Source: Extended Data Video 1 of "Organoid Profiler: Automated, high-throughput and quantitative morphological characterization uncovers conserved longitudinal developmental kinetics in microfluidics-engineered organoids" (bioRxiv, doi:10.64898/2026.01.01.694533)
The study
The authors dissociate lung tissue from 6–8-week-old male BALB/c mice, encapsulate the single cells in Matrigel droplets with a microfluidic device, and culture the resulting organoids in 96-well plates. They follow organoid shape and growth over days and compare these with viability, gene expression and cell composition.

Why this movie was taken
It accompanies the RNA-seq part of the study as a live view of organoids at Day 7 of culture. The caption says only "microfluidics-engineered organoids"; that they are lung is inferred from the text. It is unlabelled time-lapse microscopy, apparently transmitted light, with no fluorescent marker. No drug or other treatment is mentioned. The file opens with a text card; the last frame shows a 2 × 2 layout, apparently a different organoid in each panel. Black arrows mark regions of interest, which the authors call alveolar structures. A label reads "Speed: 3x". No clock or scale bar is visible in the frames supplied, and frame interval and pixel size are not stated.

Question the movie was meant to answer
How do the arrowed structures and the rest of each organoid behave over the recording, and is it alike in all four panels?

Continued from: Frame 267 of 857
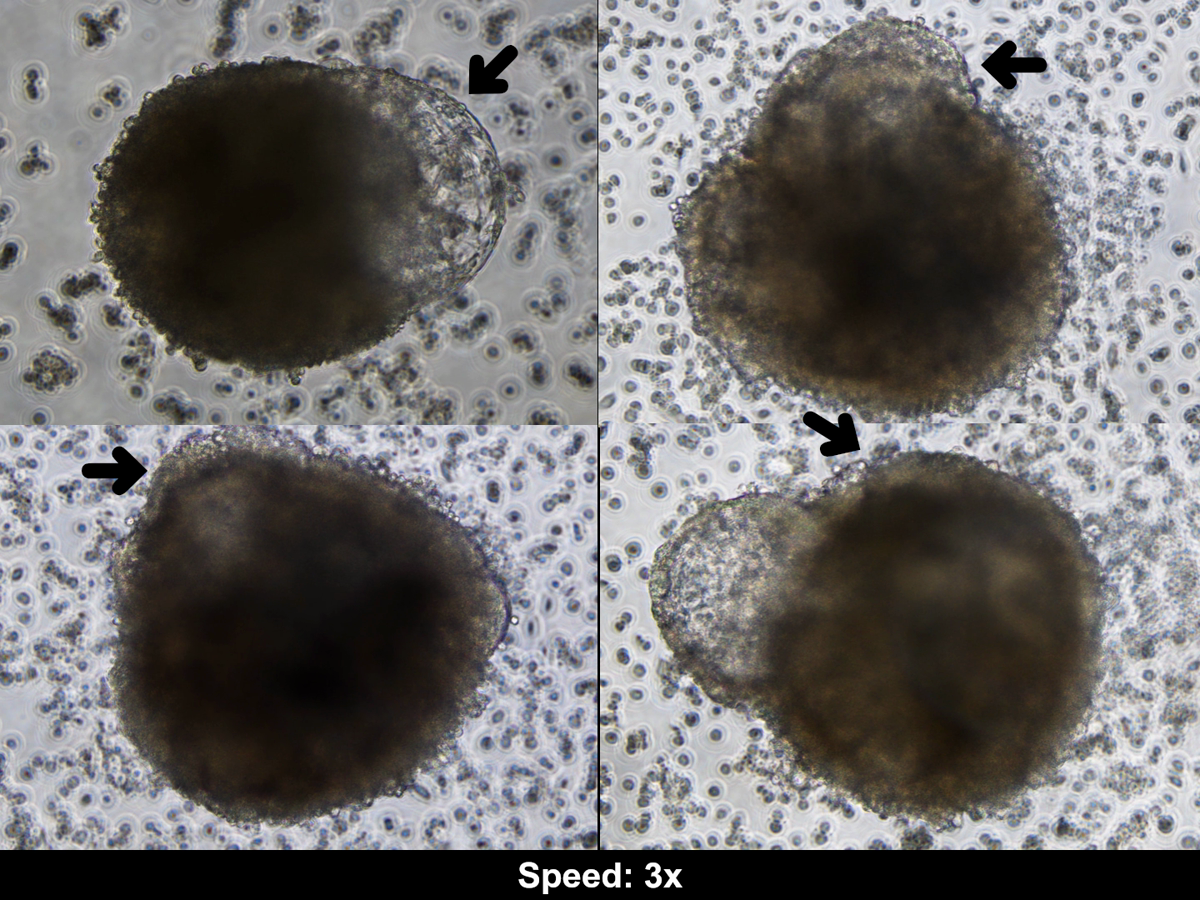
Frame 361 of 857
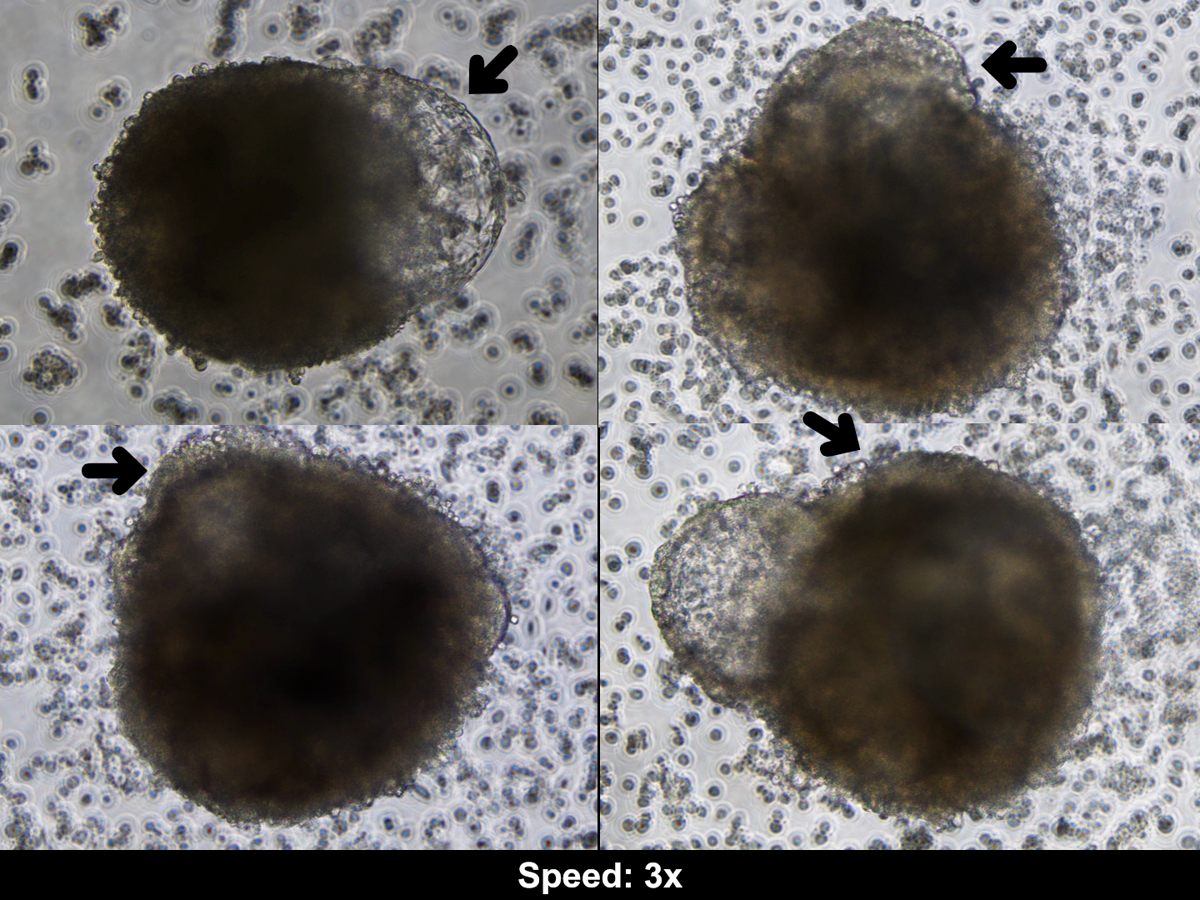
All four organoids now contract at or beside their arrows. The most opaque one gives the largest pull, with tissue under the shoulder moving about a fifth of a loose cell's width along the rim before returning in the next image. It is pulling again, at about half the size, as the interval ends. The broad-capped organoid twitches three times and is also mid-pull at the end. The cleft organoid twitches once, leaving a smaller remainder in the following image, so its relaxation is probably not instantaneous.

The streaked dome has at least two motors. In four successive images its streaks are drawn toward the dense body, then its arrowed wall slides toward the dome's tip, then each happens again. A single contractile band would repeat one pattern, so separate cell groups are probably firing out of step.

Pulmonary-vein cardiomyocytes can do this: in mouse lung slices they contract spontaneously and asynchronously, with ripples at about 0.6 to 1.3 per second (PMC3930634). Immature skeletal muscle cells remain as good a candidate. The detached cells do not move during these pulls.

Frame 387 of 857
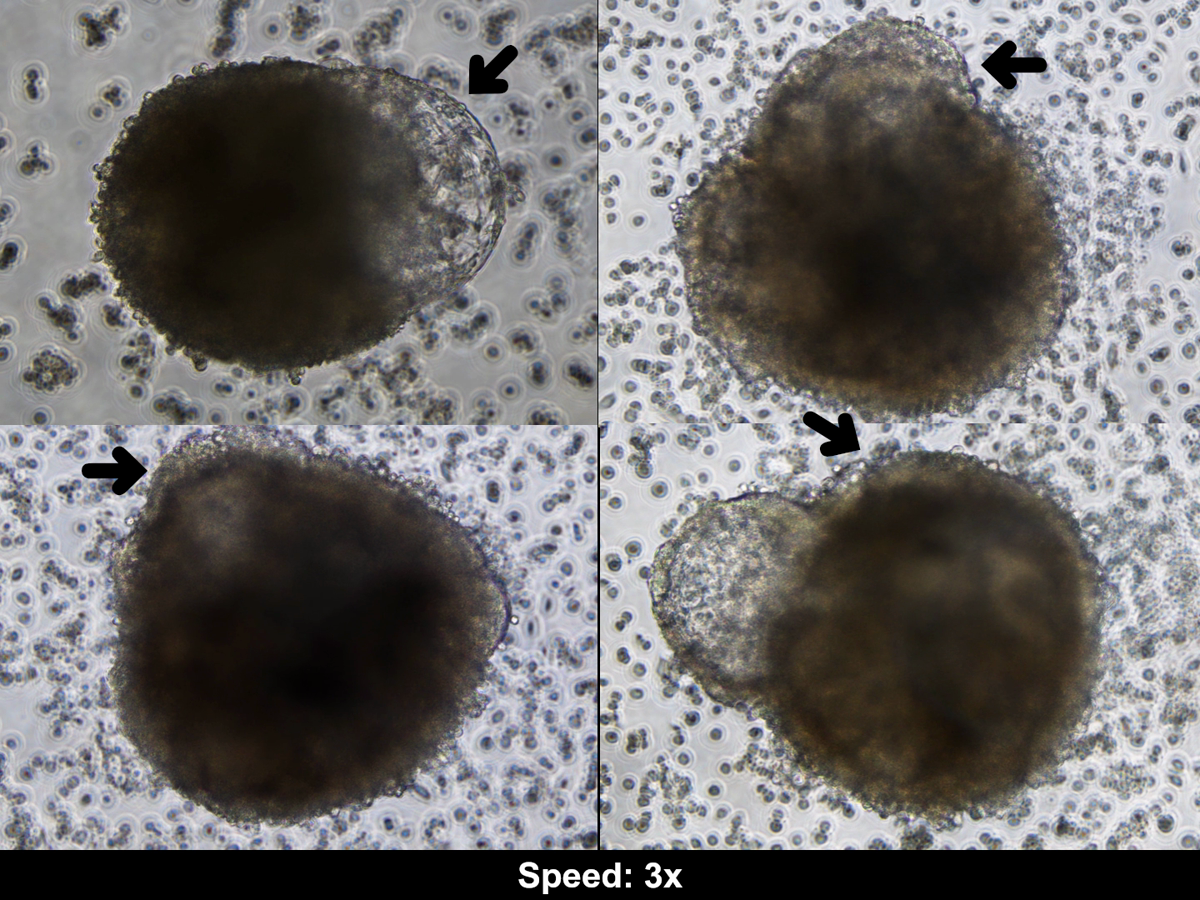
The broad-capped and most opaque organoids relax from the pulls that ended the last interval: the arrowed flank of one and the shoulder of the other return to their resting places in the next image. Full return shows that the tissue is elastic and was held displaced only while the contractile cells pulled.

The organoid with the dome-body cleft seems to shift and its border sharpens, but its loose cells move by the same small distance in the same direction. Contractile cells could not carry detached neighbours along, so this is a stage and focus change and not the lobes drawing together.

The streaked dome stays close to its resting shape. With about three images in this interval, a short twitch could easily have been missed, so this quiet does not show that its motors have stopped.

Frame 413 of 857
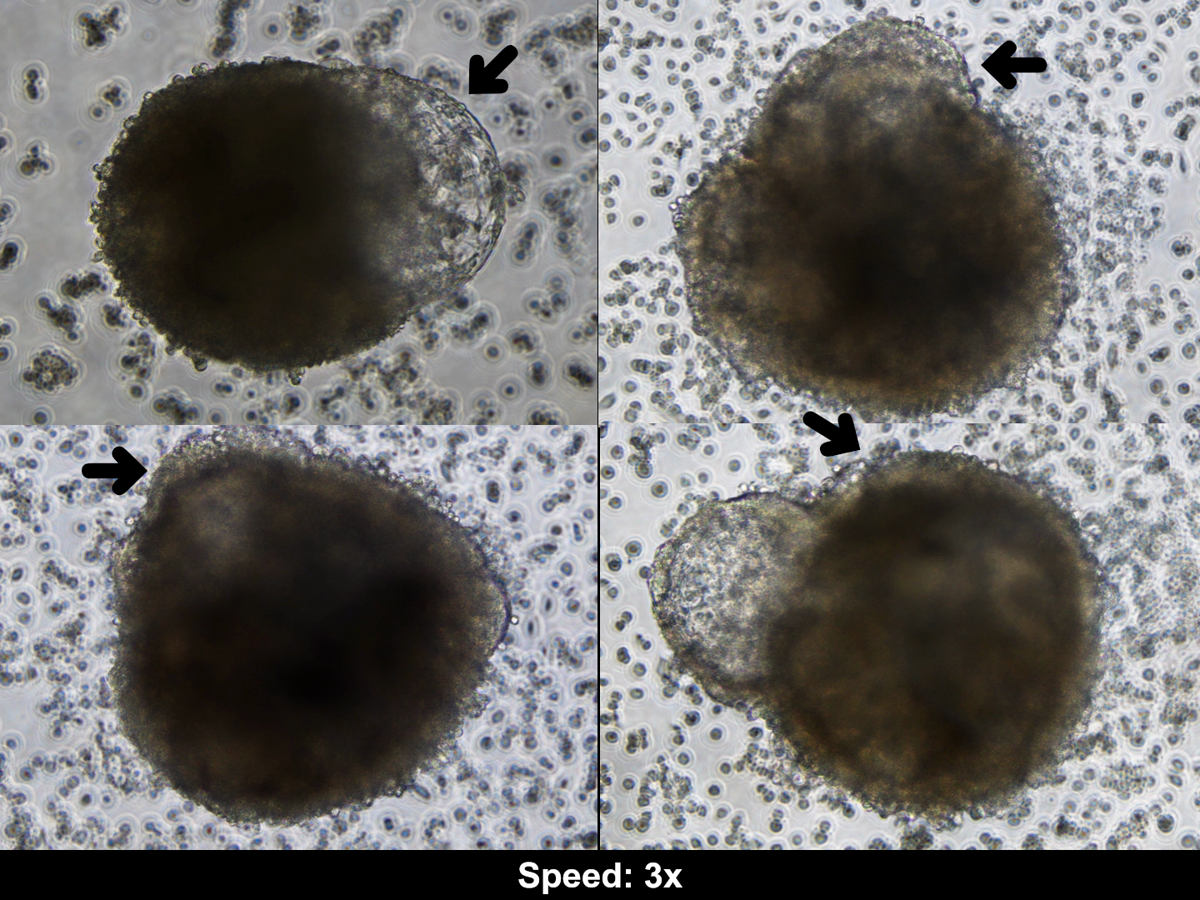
All four organoids pause. No arrowed site pulls away from its resting place; only a slight last settling of the cleft organoid's field and a faint shift of the streaks in the clear dome remain. The rounded cells along each rim hold their positions, and the cleft does not tighten further.

The pause covers about three image changes, or under three seconds if the timing assumptions hold. Steady beating once per second could hide from one-per-second sampling, because each look would catch the same phase, but it could not then also show the scattered pulls seen so far. The contractile cells therefore probably fire irregularly, with rests between pulls. In mouse pulmonary-vein cardiomyocytes, spontaneous calcium signals vary widely in rate from cell to cell (PMC3930634), and immature skeletal muscle cells without nerve input could be as irregular. Quiet seconds are thus part of the activity and not evidence that contractile cells are absent.

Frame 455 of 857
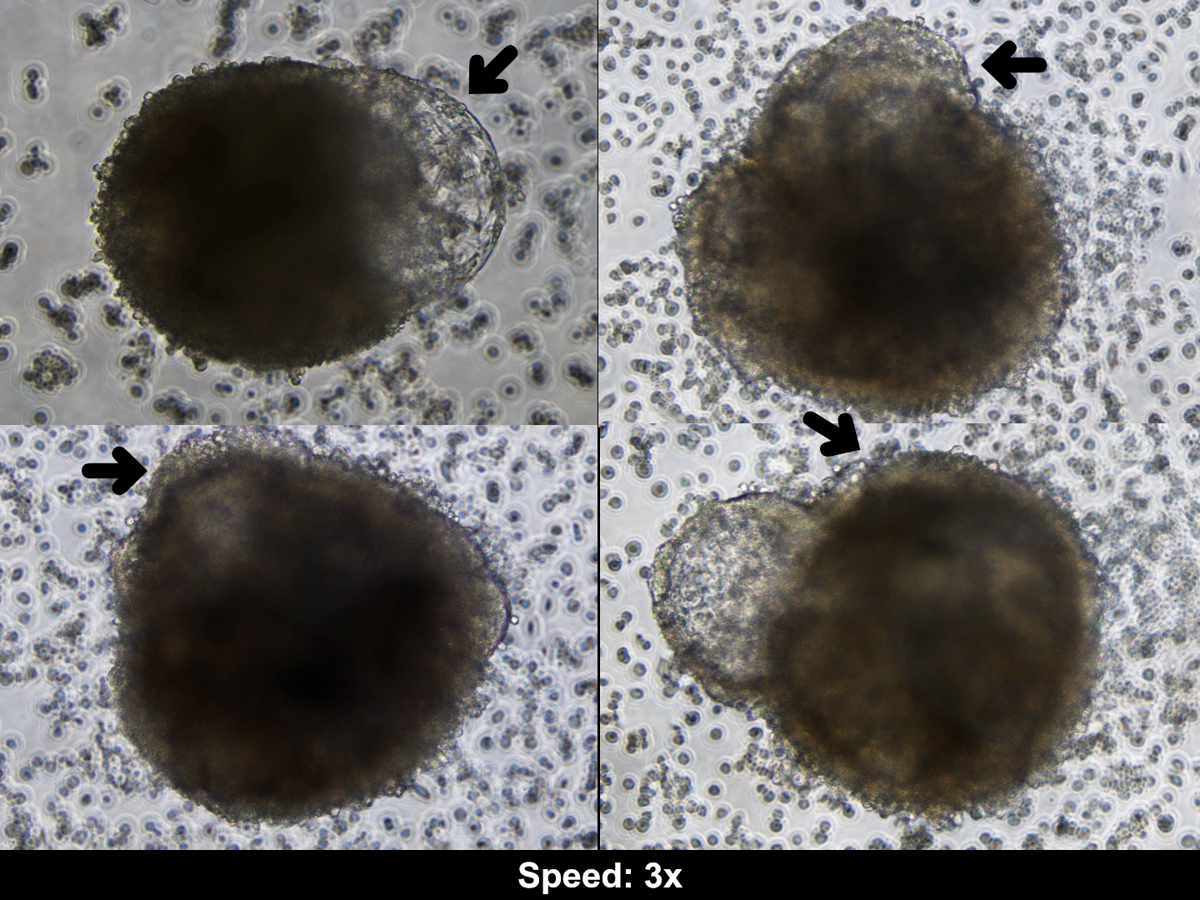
Two organoids contract again while two rest. The broad-capped one pulls its arrowed flank inward twice, two images apart, by a little under a tenth of a loose cell's width. Both pulls follow the earlier path, so the same cells are probably shortening each time along a fixed line. Their sizes differ, which could mean that different numbers of cells joined in, or only that the two images caught different phases of the twitch.

The cleft organoid twitches during the first of these pulls. Its border tissue slides along the rim toward the dense body, the dome follows by a smaller amount, and a trace of displacement remains in the next image. The thin dome thus behaves as a load that is dragged, while the motor probably lies at the border under the arrow. The two organoids share that moment but not their other pulls, so coincidence is more likely than coupling.

The most opaque organoid is still, and the streaked dome shows only a slight shift.

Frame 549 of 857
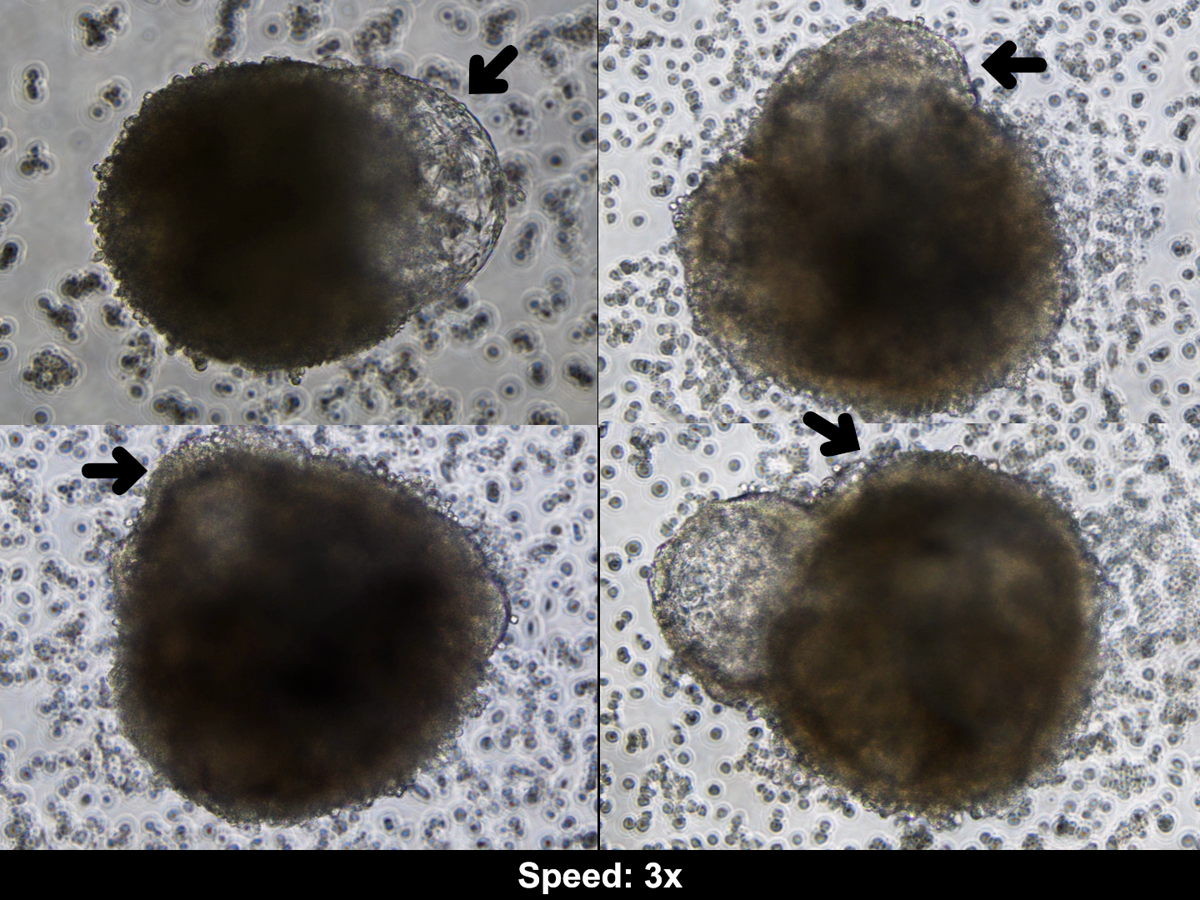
The most opaque organoid ends a long rest with its strongest pull so far. After about seventeen quiet images, tissue beneath the arrowed shoulder moves about a fifth of a loose cell's width and the crown slides along the rim toward the adjoining flank. The opposite cap and the far rim move slightly the other way around, so the dense body turns a little as a whole. A local motor pulling off-centre on a stiff, connected mass would do this, and the dense tissue therefore transmits force even if its core is partly dead.

The streaked dome twitches twice, its streaks being drawn toward the dense body by about a tenth of a cell's width, and the broad-capped organoid twitches twice more, the second time weakly. The cleft organoid rests.

One of the smaller pulls falls at the same moment in two organoids, but the others do not match, which again favours independent triggers.

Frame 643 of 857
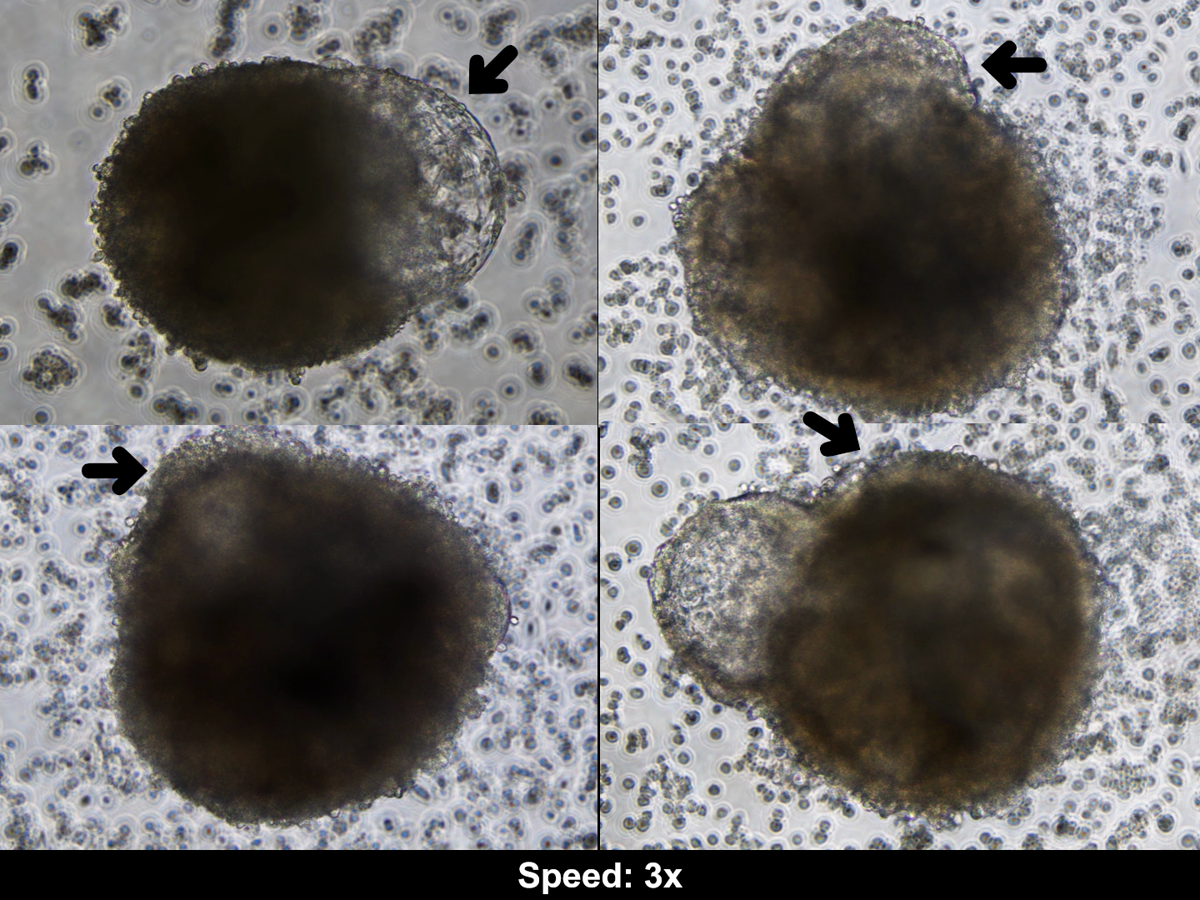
The most opaque organoid relaxes from its large pull in the next image, gives one weak twitch, and then contracts clearly again near the end. Its shoulder travels the same path each time, so the same contractile group is probably reused. Its rim cells also soften as the interval closes, but the loose cells blur and shift with them, so that part is a focus change overlapping the last contraction.

The streaked dome works in both of its modes. Its arrowed wall slides toward the dome's tip twice, three images apart, by nearly a tenth of a loose cell's width, and later its streaks are pulled toward the dense body. Wall and streaks therefore probably belong to separately triggered contractile groups. The lumen, if fluid-filled, need not lose volume, since tissue slides along the wall and does not close in from all sides.

The cleft organoid twitches once at its arrowed border. The broad-capped organoid rests throughout, so quiet spells are not confined to any one organoid.

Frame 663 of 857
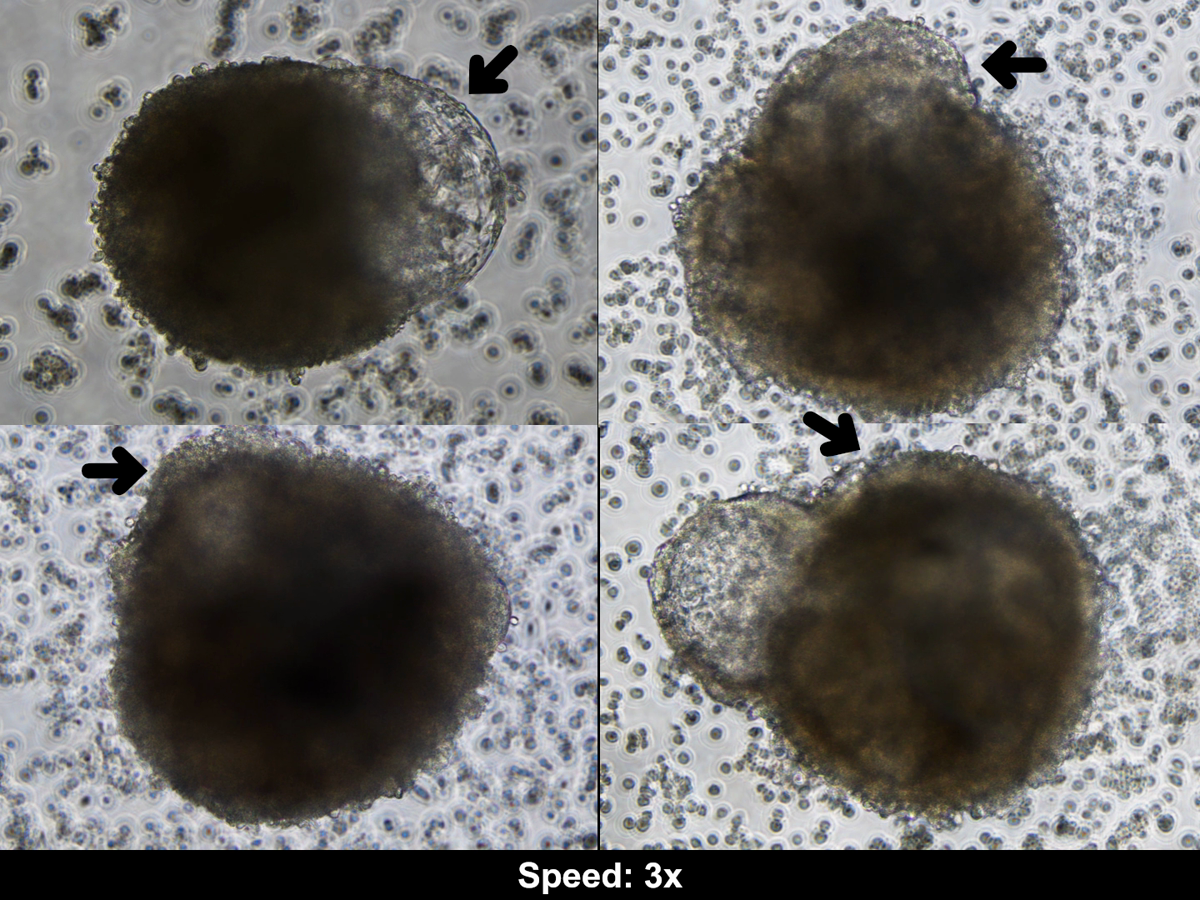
All four organoids pause again. The broad cap's arrowed flank, the cleft organoid's border and the opaque organoid's shoulder all stay near their resting places, while the streaks in the thin dome shift only faintly.

Only about three separate images fall in this interval, one per second if the timing assumptions hold, so a twitch lasting a fraction of a second could pass between them. The pause is therefore weak evidence about beating rate, and weaker still for the most opaque organoid, whose rim is blurred together with its loose cells.

I earlier inferred too much from seeing no gel outside: Matrigel is transparent, so a thin layer could still surround the organoids, help restore their shape after each pull, and pin the loose cells. Pinned cells would also be weaker evidence against ciliary flow, although even an anchoring gel lets so little of each pull spread outward that the loose cells do not visibly move during contractions.

